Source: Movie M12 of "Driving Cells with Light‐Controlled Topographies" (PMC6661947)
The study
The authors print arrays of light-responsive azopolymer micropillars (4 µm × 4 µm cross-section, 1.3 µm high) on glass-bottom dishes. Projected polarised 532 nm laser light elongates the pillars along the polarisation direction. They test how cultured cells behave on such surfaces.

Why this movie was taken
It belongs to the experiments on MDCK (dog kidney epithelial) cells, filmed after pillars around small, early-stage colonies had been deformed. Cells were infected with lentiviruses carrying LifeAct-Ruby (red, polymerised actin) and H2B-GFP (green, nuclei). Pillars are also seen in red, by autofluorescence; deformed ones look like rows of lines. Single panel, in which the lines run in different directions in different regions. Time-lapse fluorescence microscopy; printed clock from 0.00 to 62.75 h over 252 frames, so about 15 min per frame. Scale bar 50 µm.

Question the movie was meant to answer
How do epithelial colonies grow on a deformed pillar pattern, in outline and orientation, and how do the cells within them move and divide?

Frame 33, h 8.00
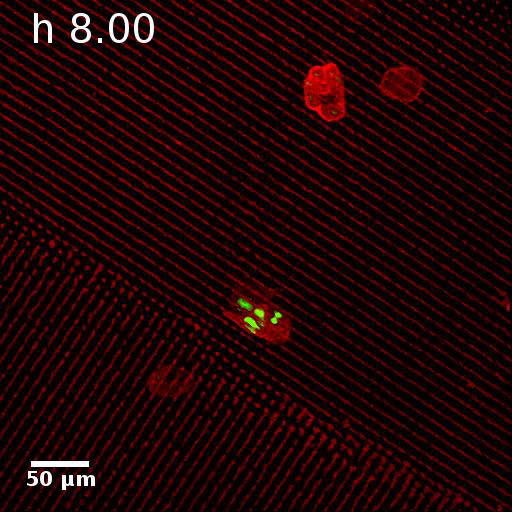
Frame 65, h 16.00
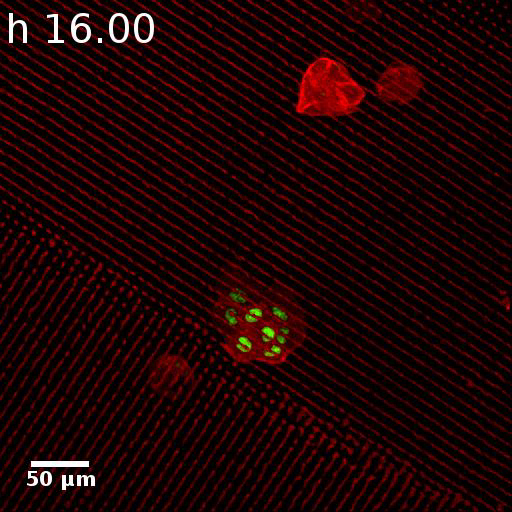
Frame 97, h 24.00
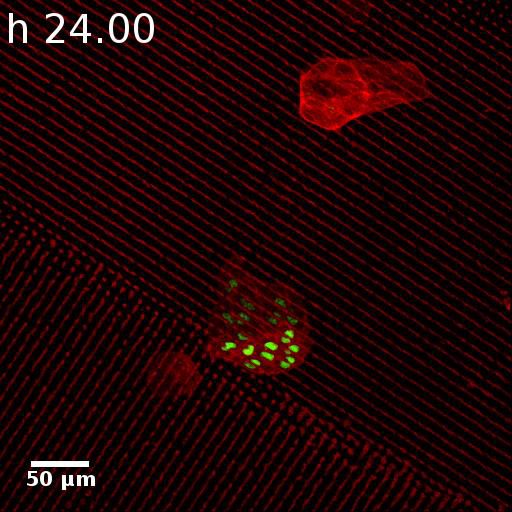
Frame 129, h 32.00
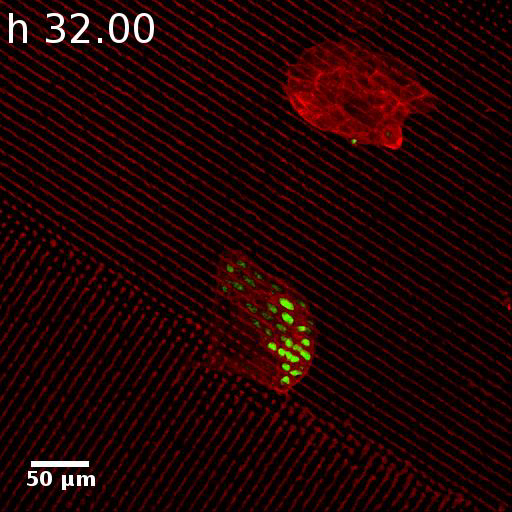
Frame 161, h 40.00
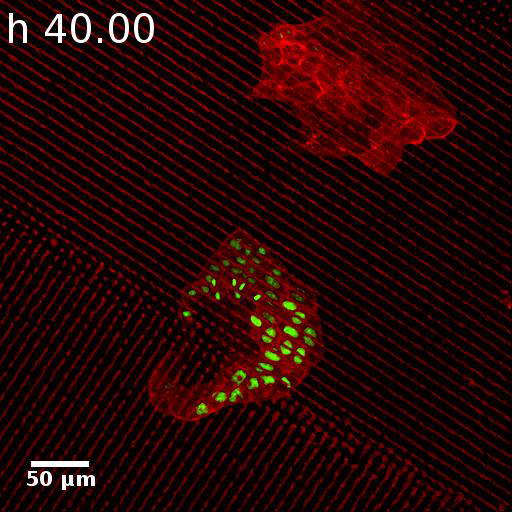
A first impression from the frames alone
Two sister-like clones in one epithelium keep separate mitotic clocks and drift out of phase. Seen: mitoses come in rounds within each lineage. The dimmer lineage leads by about 1 h at h 19-21 and h 29-31, then by several hours after h 38. Its rounds recur about every 10-11 h until the end, while the bright lineage lengthens to roughly 11-13 h. Known: sisters and cousins often share correlated cycle times. Inference: timing appears inherited by clone and persists despite shared junctions and medium, so contact does not synchronise the lineages. The slower clone also carries the most H2B-GFP and is the more crowded, so reporter load, light dose or crowding could slow it.

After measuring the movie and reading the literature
Two cell families divide in separate waves
In one small island of kidney cells, a dimly and a brightly labelled family divide in waves that start nearly together and drift apart by several hours; why they drift is untested, but crowding of the bright cells fits better than a clock fixed by family.

No complete lineage tree could be built, and only one island holds two families, so what follows describes one case and cannot settle its cause.

The island starts with four nuclei. A first round at f34-41 gives four dim and four bright nuclei. By eye, all eight divide in round 2: dim at f77-81, bright at f80-84, a mean lead of 0.75 h on the printed clock. In round 3, eight dim divide at f118-124 and eight bright at about f123-136. A detector that recovers these dim divisions puts later dim waves near f160 (13 clean events) and f206 (28 of 32 expected), and another is under way from f243. Bright cells lag by roughly 3 h in round 4 and 4.5-5 h in round 5, although bright events there were not all itemised and the waves overlap. Automatic class counts gave the opposite order in rounds 2 and 3 and no gap in round 4; they disagree with the nuclei seen by eye and were set aside, which leaves the round 5 count as support only where eye and detector agree.

So the rounds and growing dim lead are seen. A clock fixed by family is less convincing. The first cycle is equal in both, 42.5 and 42 frames, though from two founders each. The bright family splits into early and late groups in round 4, and two bright tip cells divide about 10.5 h after the tip division at f163, as dim cells do, with part of that identity inferred. Bright nuclei are closer together when the gap opens, 21.9 against 27.8 px. Dim cells near the bright mass divide later in round 5 (rho -0.54, n=28), but not in round 4 (rho -0.07, n=13), and the result shifts with the brightness cut. I favour decaying inherited synchrony plus crowding or position, at about 55%; inherited cycle length remains at about 25%.

Division rounds also appear in the authors' markers in s014, but not clearly in the larger s012 colony. No other opened movie has two families to compare.

The paper reports no synchrony. Its 26 h division time and 120 h figure axes conflict with this printed clock, so hours may be too short. Lineage-linked timing in H2B-labelled MDCK colonies is published (PMC6478688), with intrinsic causes preferred there. What remains new is two families drifting apart within one island: a modest example of a known kind.

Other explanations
(a) Heritable clone-specific cycle length, the first reader's reading: about 25%. For: bright average longer in every interval after round 2. Against: equal first cycle (n=2 founders each), sub-waves inside the bright family, quick tip cells (2 events). With one family of each kind, clone and place cannot be separated.
(b) Reporter load or light dose: about 10%. For: the brighter class is slower. Against: tip cells and first cycle as above. No dose-response could be measured, because the display is saturated.
(c) Pattern: part of the bright arm crosses to the orthogonal lines: about 5%. The tip cells lie on that second pattern and are not slow. Not tested further.
(d) Class assignment, pillar shadow or focus: about 5% as a full account. It cannot make the dim waves seen both by eye and detector, but could move bright means by an hour or more.
(e) Contact imposing or preventing synchrony: untested. The drift shows only that these two families were not locked together.

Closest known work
Nearest, opened in part: PMC6478688. H2B-labelled single MDCK cells tracked as colonies form, up to seven generations; cycle duration varies between sublineages, assigned to asymmetric divisions, with external influences 'not detectable'. Same: cell line, reporter, lineage timing in colonies. Left as new: two labelled families side by side in one island with a phase gap that grows, n=1 island.
PMC7018508, opened in part: cycle lengths correlate up to second cousins in neuroblastoma and mouse ES lineages, with no spatial effect found. Same: relatives stay similar. Differs: not epithelial, no two-family island. Both papers favour intrinsic over positional causes, which counts against my crowding reading.
PMC11947467, abstract opening only, not opened: model of cell-cycle regulation by crowding in epithelia. PMC7174381, abstract opening only, not opened: model of colony growth under contact inhibition. MDCK contact-inhibition papers I recall were not returned by the searches and remain leads.

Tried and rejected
Class counts over time: gave the opposite order in rounds 2-3 and no gap in round 4; rejected there because counts disagree with nuclei seen by eye. Automatic mitosis detector: recovers dim divisions seen by eye, swamped by small saturated nuclei in the bright class. Distance and density within the dim class: no effect in round 4, too few in round 3, cut-dependent in round 5. Mitosis detection in s012: contaminated by scale bar and texture; nuclear counts showed no clear rounds. One uniform slow bright clock: not kept, because of sub-waves and tip cells.

